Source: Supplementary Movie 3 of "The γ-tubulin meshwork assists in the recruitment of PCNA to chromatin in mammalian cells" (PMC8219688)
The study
The authors ask whether γ-tubulin, a protein of centrosomes and of thread-like cellular structures, has a part in where PCNA is found in the cell. They change γ-tubulin levels or mutate a putative PCNA-binding motif in it, and follow PCNA in fixed and living cells.

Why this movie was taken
It is the wild-type reference for a matching movie of cells with the mutated motif. Living human U2OS osteosarcoma cells have their own TUBG1 targeted by CRISPR (sgRNA) and stably express an sgRNA-resistant normal γ-tubulin. They also express the cell cycle chromobody, an RFP-tagged nanobody that binds endogenous PCNA. The single greyscale panel is taken to be this RFP signal: brighter means more chromobody. γ-Tubulin is not shown. Images were collected every 5 min; the file has 235 frames, some apparently repeated. No clock or scale bar is printed.

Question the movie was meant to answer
How do the distribution, pattern and intensity of the PCNA signal in individual cells behave over time when γ-tubulin is wild type?

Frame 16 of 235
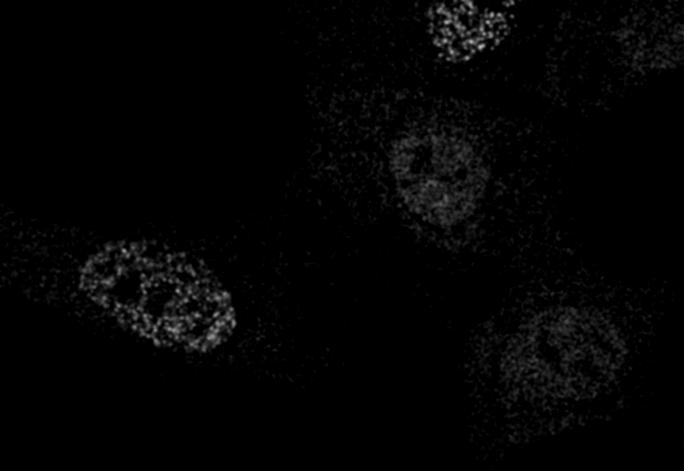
The left cell starts S phase in these opening 75 min. PCNA is a ring-shaped clamp that encircles DNA and tethers polymerases at replication forks, and the RFP chromobody shows where it gathers, although the level of free chromobody also affects brightness. At first PCNA is dim and almost even in this elongated nucleus, apart from a few points beside a nucleolus-like gap. Over about 30–60 min discrete foci appear across the nucleoplasm, and nuclear signal rises about threefold. The same change from diffuse to speckled PCNA marks S-phase entry in HeLa chromobody cells (PMC3447815), so by now this cell is in early S. These cells rely on sgRNA-resistant normal γ-tubulin in place of their targeted TUBG1, so the putative PCNA-binding motif is intact.

The neighbours are out of step, as expected of an unsynchronised culture. The nucleus cut off at the top edge holds dense foci from the start, so it was already replicating. The central nucleus roughly doubles in brightness and the lower-right one stays dim, both with even, fine grain that may be noise, so G1 and G2 remain open. Part of the rise is therefore shared between cells, perhaps through focus, illumination or chromobody expression, but only the left cell newly forms foci. A fifth cell is too faint to stage. Weak cytoplasmic signal is probably mostly unbound chromobody.

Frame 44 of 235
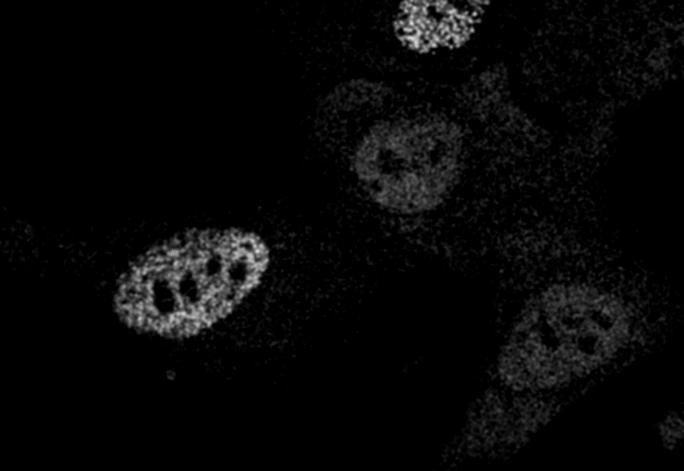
The left cell is building up its early-S replication programme, with more PCNA now in its nucleus. Over about 2 h 20 min, its separate small foci gradually give way to a brighter, finer, almost continuous mesh that leaves the nucleoli sharply dark. One explanation is more, closely packed replication sites; another is a growing unbound pool filling the gaps. Dispersal towards G2 is unlikely so soon after the first foci formed, with no rim, perinucleolar or large late foci in between. The nucleus also rotates, so a changed focal plane may contribute.

The top cell keeps discrete foci as it brightens, which fits continuing S phase. The central and lower-right nuclei brighten modestly without clear foci. They may be in G1 accumulating PCNA before S, but G2 remains open. The left nucleus rises more than twofold and the central one by less than half, so a shared focus or illumination drift cannot explain all of it. Antigen binding stabilises chromobodies (PMC6640688), so rising signal could reflect more PCNA in the nucleus.

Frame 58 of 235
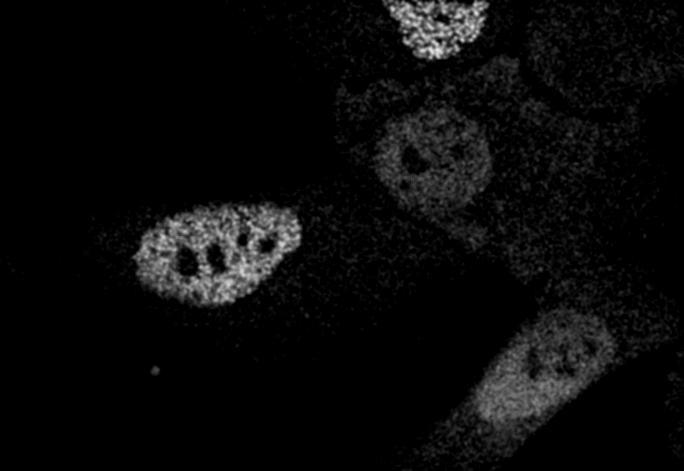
The lower-right cell redistributes its PCNA-chromobody signal over at most 70 min. From about the middle of the interval, the zone beside its nucleoli-bearing region brightens steadily until it outshines that region, and the cell narrows and compacts. Its neighbours do not brighten in step, which weakens the shared focus or illumination drift suggested earlier. The bright zone has no foci and no clear nuclear border, so it is probably cytoplasm thickening beside or over the nucleus as the cell contracts, perhaps the start of rounding towards mitosis. That would tilt this cell towards G2, but simple retraction or a tilted nucleus would look similar. Nucleoli remain visible, so nuclear breakdown is not shown.

The left cell stays in a dense, fine mesh that excludes its nucleoli, becoming at most slightly more even, while the top cell keeps coarser foci. Both fit continuing S phase, with no late-S pattern yet. The central nucleus stays dim and without clear foci, showing no sign of S-phase entry.

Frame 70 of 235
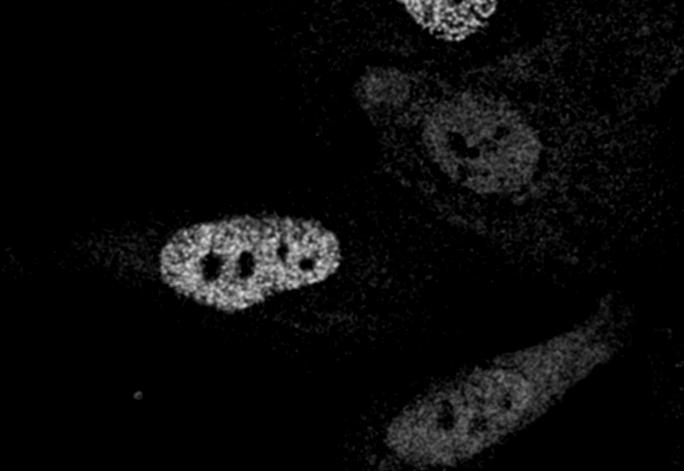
The lower-right cell does not go on to mitosis: it stays compact and bright for roughly the first third of this interval (at most 60 min in all), then stretches out and dims. Its nucleus keeps its nucleoli and advances with the cell, leaving a tapering tail behind. This corrects the earlier lean towards mitotic rounding and G2: the brightening was probably cytoplasm thickening during a contraction linked to migration, and the dimming its thinning as the cell spread. PCNA content need not have changed, and without foci G1 and G2 both remain open.

The left nucleus bends and shifts, but its PCNA keeps the same dense mesh around sharp nucleoli, consistent with prolonged S phase. The top nucleus retains coarser foci, now perhaps lining the edges of dark, nucleolus-like areas. That could hint at mid-S, but too little of it remains in view. The central nucleus stays dim and focus-free while its cell moves and gathers cytoplasm into a lobe at one edge, probably by retraction.

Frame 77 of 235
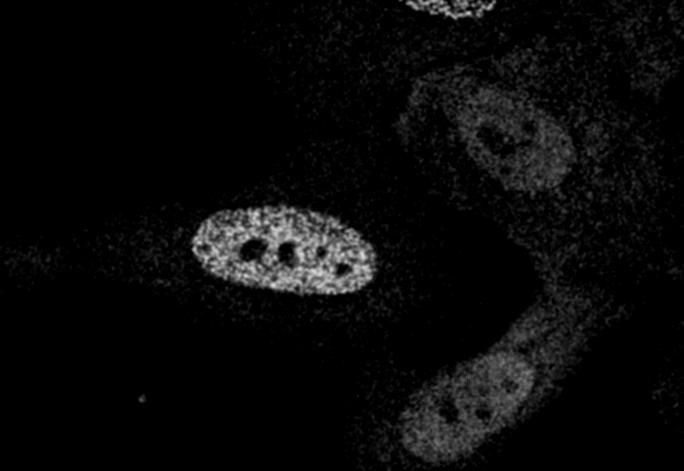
The left nucleus regains a smooth oval outline: its bend relaxes over roughly the first 25 min, then it tilts and moves on, with its nucleoli in the same order. Probably the cytoskeletal load on it eased as the cell migrated, letting the elastic lamina and chromatin recover. PCNA does not visibly respond, keeping a similar brightness and a dense mesh outside the nucleoli. That fits continuing S phase, with no mid- or late-S pattern yet, but individual grains cannot be followed between frames, so some of the mesh may be noise over an abundant diffuse pool.

The lower-right cell's tail shortens and broadens toward the central cell. As the cytoplasm thins, the nucleus stands out, exposing nuclear PCNA enrichment without foci; this supports thickness, rather than PCNA redistribution, as the cause of the earlier brightening. The central cell's lobe flattens into a thin edge while its nucleus elongates, still focus-free. The top nucleus is leaving view with its coarse foci, so its S-phase stage can no longer be judged.

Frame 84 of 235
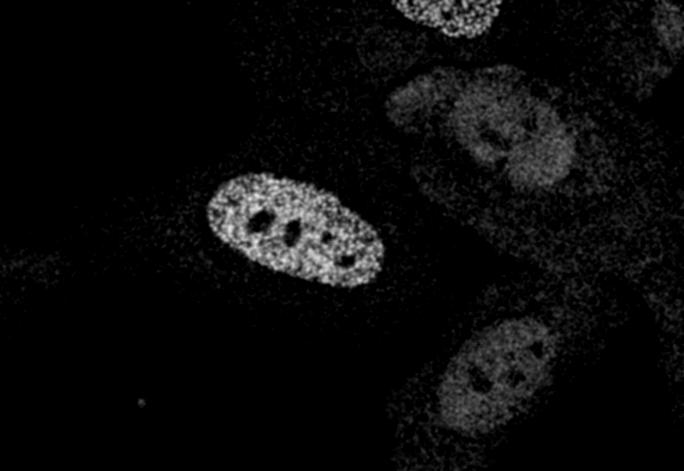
The lower-right cell is moving back toward the central cell: over at most 35 min its nucleus advances into the former tail, which spreads and dims, while cytoplasm extends behind it. That extension was therefore probably becoming a new leading side, a reversal of the polarity I described earlier. Its nucleus still shows diffuse PCNA without clear foci, so G1 and G2 remain open.

The top nucleus moves back into view, so it had not left for good as I suggested. Its PCNA remains in discrete, closely packed foci around a small nucleolus-like gap, supporting continued S phase, with no large late-S clusters in the visible part.

The central cell steadily rebuilds a rounded lobe, suggesting repeated protrusion and retraction. One end of its nuclear region brightens only at the end, probably from overlapping cytoplasm or nuclear tilt rather than PCNA recruitment. The left nucleus keeps tilting, but its PCNA mesh and nucleoli are essentially unchanged, so it has not yet moved beyond the early-S pattern.

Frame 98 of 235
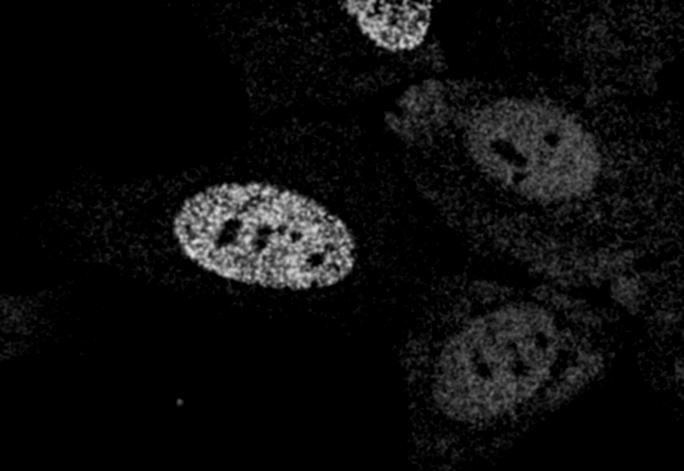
PCNA keeps its cell-specific patterns over at most 70 min, while most visible change comes from cell shape and movement. The left nucleus drifts on and broadens slightly, with PCNA still in a bright, dense mesh around its nucleoli. Its nuclear signal, which had climbed for hours since the first foci, now levels off. No mid- or late-S pattern appears, so the cell is probably still in early S phase. Only at the end does one nucleolar gap look broken up, probably because the nucleus tilted through the focal plane. The top nucleus slides and turns, retaining its coarser foci, consistent with ongoing replication.

The central nucleus evens out within the first 10–25 min, supporting overlap or tilt rather than PCNA recruitment at its brighter end. Its lobe shrinks to a narrow tip, then broadens again, another retraction–protrusion cycle. The lower-right nucleus barely advances, so the reversal I described did not become sustained migration. That cell pulls in its extension and gathers cytoplasm beside the nucleus, reducing nuclear contrast late on. Neither dim nucleus forms clear foci, so no S-phase entry is seen in them.

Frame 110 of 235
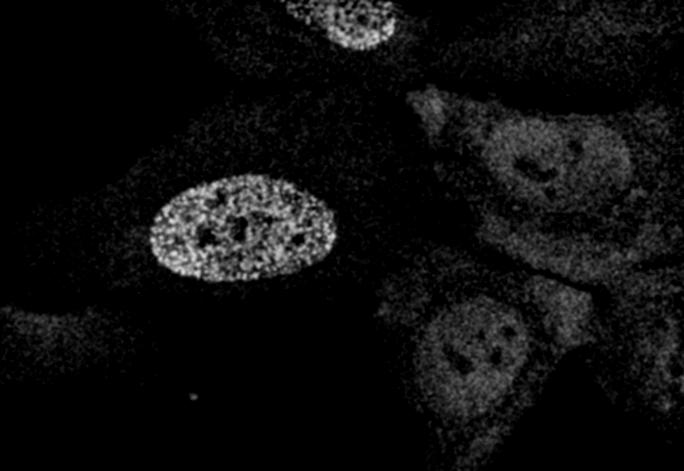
The left cell's PCNA is resolving from a near-continuous mesh into more distinct small foci, clearest in the last 10–20 min of an interval of at most 60 min. Darker gaps open between the grains, especially in the nuclear interior, and beads now line much of the nuclear edge. Average nuclear signal falls by about 15% in the same minutes, its first clear drop. The sites are probably becoming fewer or better separated, or the unbound pool is shrinking, perhaps as the cell moves toward mid-S. The nucleus also turns, so a shifted focal plane could contribute, and no true rim or large late clusters have formed. The top nucleus keeps its coarse foci around a nucleolus-like gap.

The dim central and lower-right nuclei still show no clear foci, so no S-phase entry is seen in them. The central cell narrows to a tip and draws back from the cells above it, leaving a concave free edge, while its nuclear outline indents late on. The lower-right cell gathers a cytoplasmic lobe next to the central cell, and its opposite end tapers, probably continued contraction and protrusion.

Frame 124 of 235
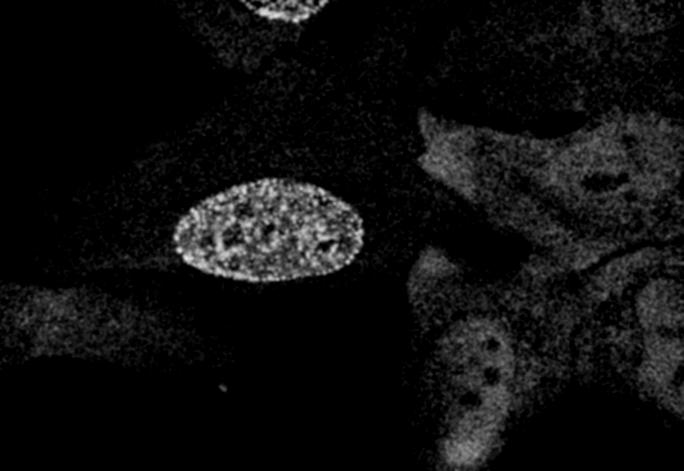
The left cell is probably moving from early into mid-S phase. Over at most 70 min, its PCNA progressively concentrates into a beaded line along most of the nuclear edge, while the interior becomes dimmer and patchier, with some brighter patches bordering nucleolar gaps. That fits replication shifting toward peripheral and perinucleolar chromatin, as known from other mammalian cells (PMC3447815). Interior foci persist and no large late clusters appear, so the transition looks incomplete; nuclear tilt may exaggerate it. The top nucleus first slides further into view within about 30 min, showing dense fine foci across the visible part and no large clusters, then turns and mostly leaves. It has now held foci for about 10 h without reaching a late-S pattern while visible.

The central cell withdraws its lower cytoplasm within about 10 min, opening a gap beside the lower-right cell, then gradually spreads back into it, while a cell from the right also moves in. The lower-right nucleus narrows and elongates, probably squeezed or stretched as its cell contracts. These dim nuclei still lack clear foci, so no S-phase entry is seen in them.

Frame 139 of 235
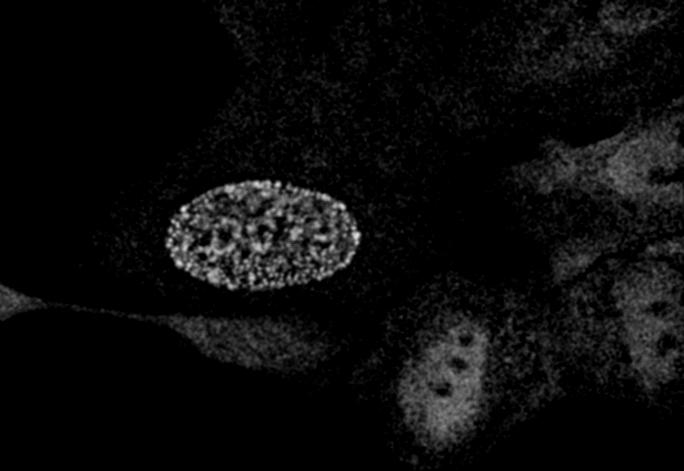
The left cell's PCNA continues towards a mid-S pattern. Over at most 75 min, the mesh opens into more separate foci with darker gaps, while beads line almost the whole nuclear edge. This persists as the nucleus turns and broadens, so tilt alone is a weaker explanation. Replication sites are probably becoming better separated as peripheral chromatin replicates, although a shrinking unbound pool could also sharpen them. Many interior foci remain, and no large late-S clusters form. The top nucleus leaves view, so its stage cannot be followed.

The central cell draws back its pointed edge slowly, then abruptly within about 15 min, probably as adhesions release under contractile tension. The lower-right cell flattens its lobe; its nucleus widens and stands out more, but without foci, so this does not show S-phase entry. Beneath the left cell, another cell's process advances while its neck thins to a thread, leaving a broad, nucleus-free end, probably cytoplasm stretched between a spreading tip and a retreating body.

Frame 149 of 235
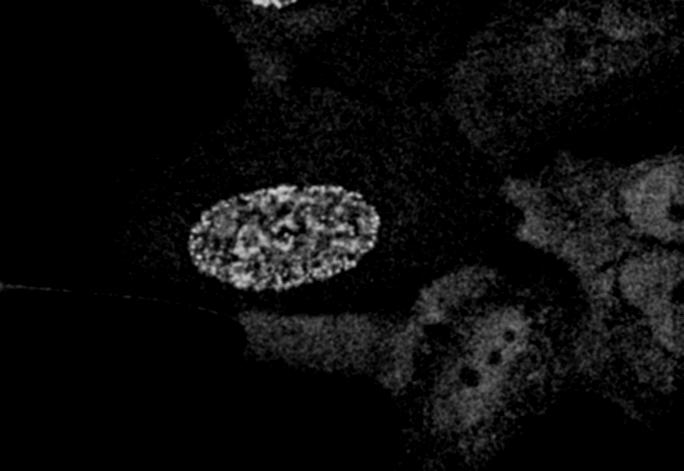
The left cell stays in a mid-S pattern. Over at most 50 min, PCNA keeps beading along the nuclear edge, while interior foci increasingly merge into short chains and patches, some curving around dark, probably nucleolar gaps. That fits replication of perinucleolar as well as peripheral chromatin, although the nucleus also tilts slightly and neighbouring foci may simply be unresolved. No few, large late-S clusters appear. A brightly focal nucleus edge reappears at the top in the last frame, probably the earlier replicating neighbour, but too little shows to stage it.

The three-nucleolus cell spreads a thin cytoplasmic skirt early on, and its nucleus shifts and dims gradually. Thinning or a lower position could explain this without PCNA loss; no foci form. The nucleus-free process keeps moving until it meets or overlaps this cell, while its neck becomes a barely visible thread, probably a tether not yet clearly severed. On the right, the central cell trades its pointed projection for a broader, ragged front, probably renewed spreading.

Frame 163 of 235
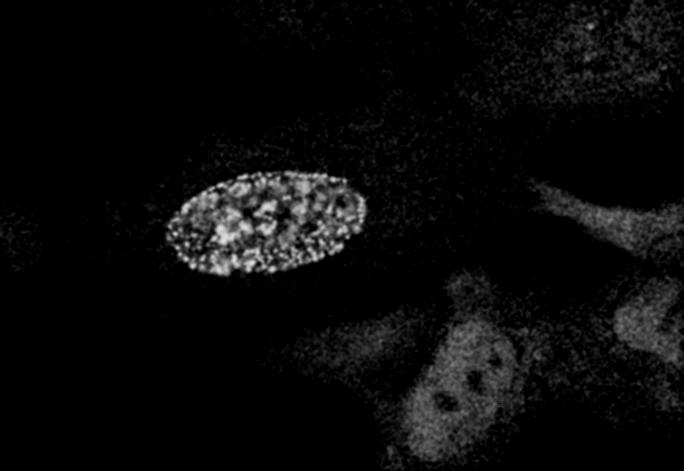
The left cell is probably progressing through mid-S phase, with replication increasingly concentrated in perinucleolar and peripheral chromatin. Over at most 70 min, interior PCNA gathers into thicker patches, one curling around a dark, probably nucleolar gap, while separate small beads still line the nuclear edge. Neighbouring replication sites may be clustering or simply be unresolved, and modest tilt may contribute. Many small foci persist, so late S is not established. The focal top nucleus leaves view again.

The three-nucleolus nucleus brightens early and stays diffuse as its cytoplasmic skirt shrinks to a small knob. This recovery favours thickness or focal position over PCNA loss for its earlier dimming, and without foci it shows no S-phase entry.

The nucleus-free process loses its visible tether within about 15 min, then tapers, draws back and dims. The thread probably broke or thinned below detection, letting tension retract it. The right-hand cell's ragged front collapses late into a narrow spike, so the renewed spreading I suggested was not sustained.

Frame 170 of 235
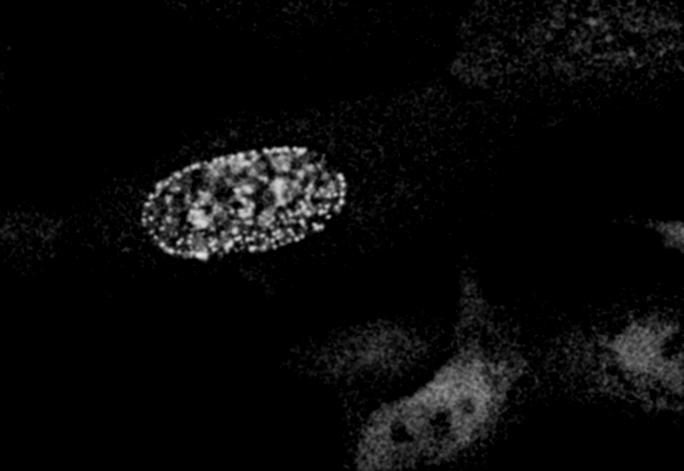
The left cell remains in mid-S phase, and its replication sites appear to be tied to stable chromatin regions. Over at most 35 min, the same interior PCNA patches stay recognisable as the nucleus drifts, including the one curled around a dark, probably nucleolar gap. A further patch toward the right end becomes more prominent in the last 10–15 min. Individual PCNA clamps may turn over within these patches, but this movie cannot show that. Peripheral beads look somewhat more separate by the end, though slight focal change could sharpen them. Abundant small foci still argue against established late S.

The three-nucleolus cell shifts its nucleus away from its small knob, which is drawn into a thin strand while its tip stays nearly in place. The tip is probably still adhering as the body moves off. PCNA remains diffuse, with no sign of S-phase entry.

The right-hand cell's spike shortens abruptly within about 5 min, then withdraws steadily, leaving a faint thread. An adhesion probably gave way under tension. The detached-looking process barely retracts further.

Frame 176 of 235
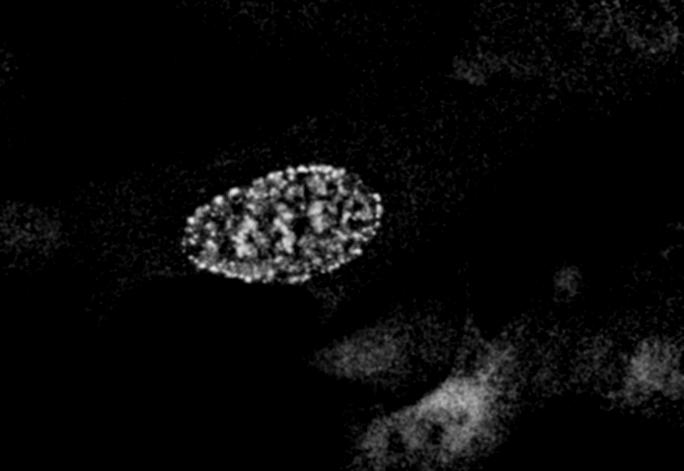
The left cell remains in mid-S phase, with PCNA still on peripheral and perinucleolar chromatin. Over at most 30 min, its nucleus drifts and becomes slightly rounder, yet the main interior PCNA patches keep their order. Two of them, including the one curled around a probable nucleolus, gradually look more like upright chains. Replication may be spreading into adjoining chromatin, but the beads along the lower side also blur into a fine band, which points to slight nuclear tilt. Many small foci persist, so late S is still not established.

The three-nucleolus cell pulls in its strand, which shortens and fades to a bare trace, so the tip I took to be adhering has probably released. Its cytoplasm gathers beside and partly over the nucleus, brightening there and blurring one nucleolus; without foci, this is not PCNA recruitment to replication sites. The right-hand spike withdraws from view. A small rounded body appears above the cells in the last 10 min, perhaps a process tip or bleb; its origin is unclear.

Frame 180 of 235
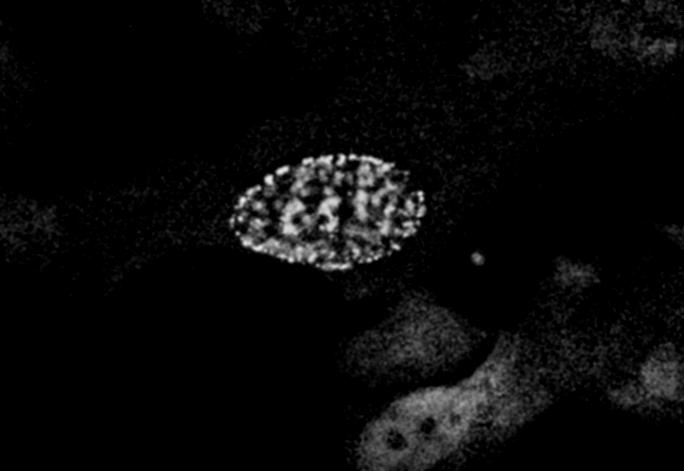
The left cell remains in mid-S phase, with replication still organised around stable perinucleolar and peripheral chromatin. Over at most 20 min, its nucleus moves toward the cells on its right, and the main PCNA patches travel with it in the same order. Two neighbouring patches now curve more clearly around small dark gaps, probably nucleolar edges. Modest tilt or sharper focus could reveal these curves without new PCNA recruitment. Beads still line most of the nuclear edge, and no large late-S clusters appear.

The three-nucleolus cell spreads and thins the cytoplasm gathered beside its nucleus. All three nucleoli then stand out in evenly diffuse PCNA, supporting cytoplasmic overlap as the cause of the earlier brightening, with no S-phase entry. The detached-looking process withdraws its tapered end. The rounded body above the cells becomes linked to faint cytoplasm, favouring a process tip over a bleb. A separate compact dot appears and brightens, perhaps a membrane fragment; its position outside any nucleus argues against a replication focus.

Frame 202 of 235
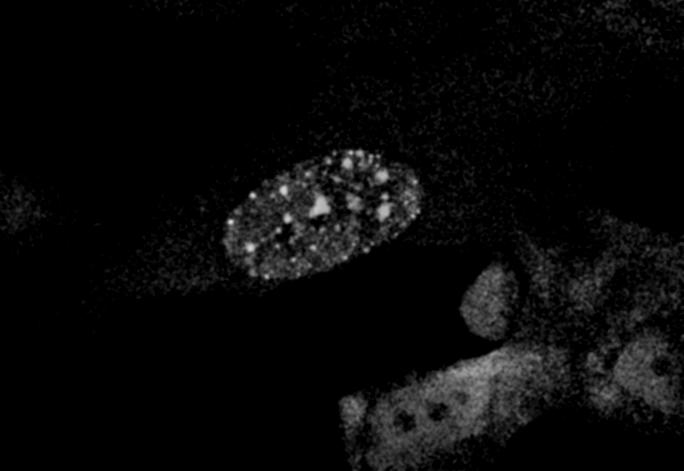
The left cell moves from mid- into late S phase as its replication becomes confined to a few large chromatin domains. Over at most 110 min, the interior PCNA patches thicken and merge into compact clusters, distinct by about halfway through, while the small foci between them thin out. In the last 20 min or so, the remaining clusters shrink and dim, peripheral beads weaken, and an even nucleoplasmic haze rises between them, first at the end away from the neighbouring cells. Average nuclear signal falls by about a quarter as this happens. PCNA is probably being unloaded as replicons finish, returning to a diffuse pool with its bound chromobody; some may be lost or lie outside the focal plane. The nucleus tilts, but focus loss alone would blur the foci, and small ones stay sharp. Clusters remain, so S phase is not finished.

The detached-looking process withdraws toward the right-hand cells, then rounds into a brighter, smooth-edged body, probably cytoplasm thickening as it contracts. The right-hand cell spreads again, bringing its nucleus into view. The three-nucleolus cell gathers, then spreads its cytoplasm and extends a small knob; its PCNA stays diffuse.

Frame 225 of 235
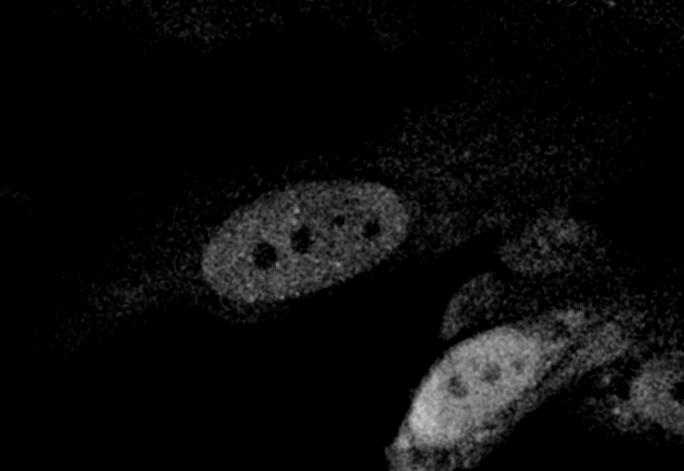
The left cell finishes replication and most likely enters G2, as PCNA leaves its last large domains for a diffuse nuclear pool. The clusters mostly fade within about 20 min. By about 40 min only scattered small dots remain, mainly at the nuclear edge, and these dwindle more slowly over the rest of at most 115 min. Four nucleoli now stand out sharply in even nucleoplasm, so defocus is unlikely to explain the loss. The clamps are probably unloaded as replicons finish, keeping their bound chromobody; the few remaining dots may be late replication or repair sites. No mitotic rounding is seen. The edge of a nucleus dips into view at the top for about 40 min with even PCNA and no foci. If it is the earlier replicating neighbour, that cell has also finished S phase, but its identity is uncertain.

The three-nucleolus cell contracts and its nucleus brightens abruptly between about 20 and 40 min, then fluctuates. The left nucleus shows no matching jump, so thickening or a focal shift is likelier than brighter illumination; PCNA accumulation remains possible, but no foci form. The rounded body flattens into a thin flap meeting right-hand cytoplasm, so it was probably still part of a living cell margin rather than a detached fragment.

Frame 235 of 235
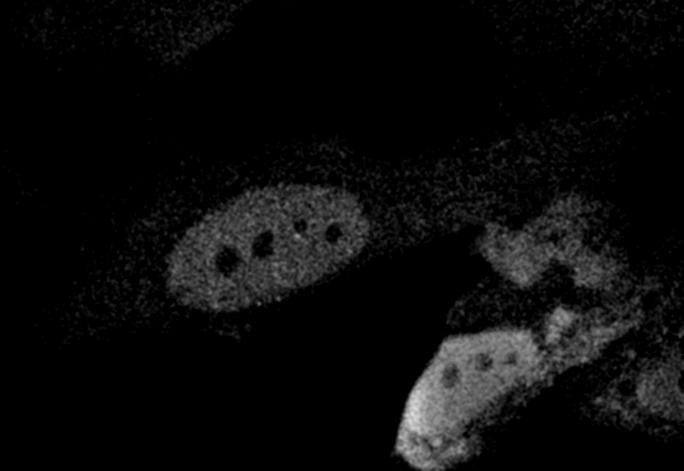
The left cell stays in a post-replicative state, most likely G2, with PCNA evenly diffuse around its four nucleoli. Over at most 50 min, its few residual dots persist mainly along the lower nuclear edge, then weaken by the end, while one remains beside a nucleolus. These may be late replication or repair sites. The nucleus drifts away from its neighbours without rounding, so mitosis is not seen; G2 averages about 2 h in HeLa chromobody cells (PMC3447815), so it need not have been due yet. With normal γ-tubulin, this cell has therefore carried PCNA from a diffuse pool through dense foci, peripheral and clustered patterns and back to dispersal.

The three-nucleolus nucleus alternates between brighter and dimmer within 5–10 min, too fast and reversible for PCNA synthesis and loss, which supports thickness or focal shifts. It becomes angular, probably as the contracting cell loads it; the persistent bright zone at its lower end is probably overlapping cytoplasm. It never formed clear foci, so its stage stays unresolved. The thin flap fades as it flattens, while nearby cytoplasm gathers into ragged lobes, probably by retraction.

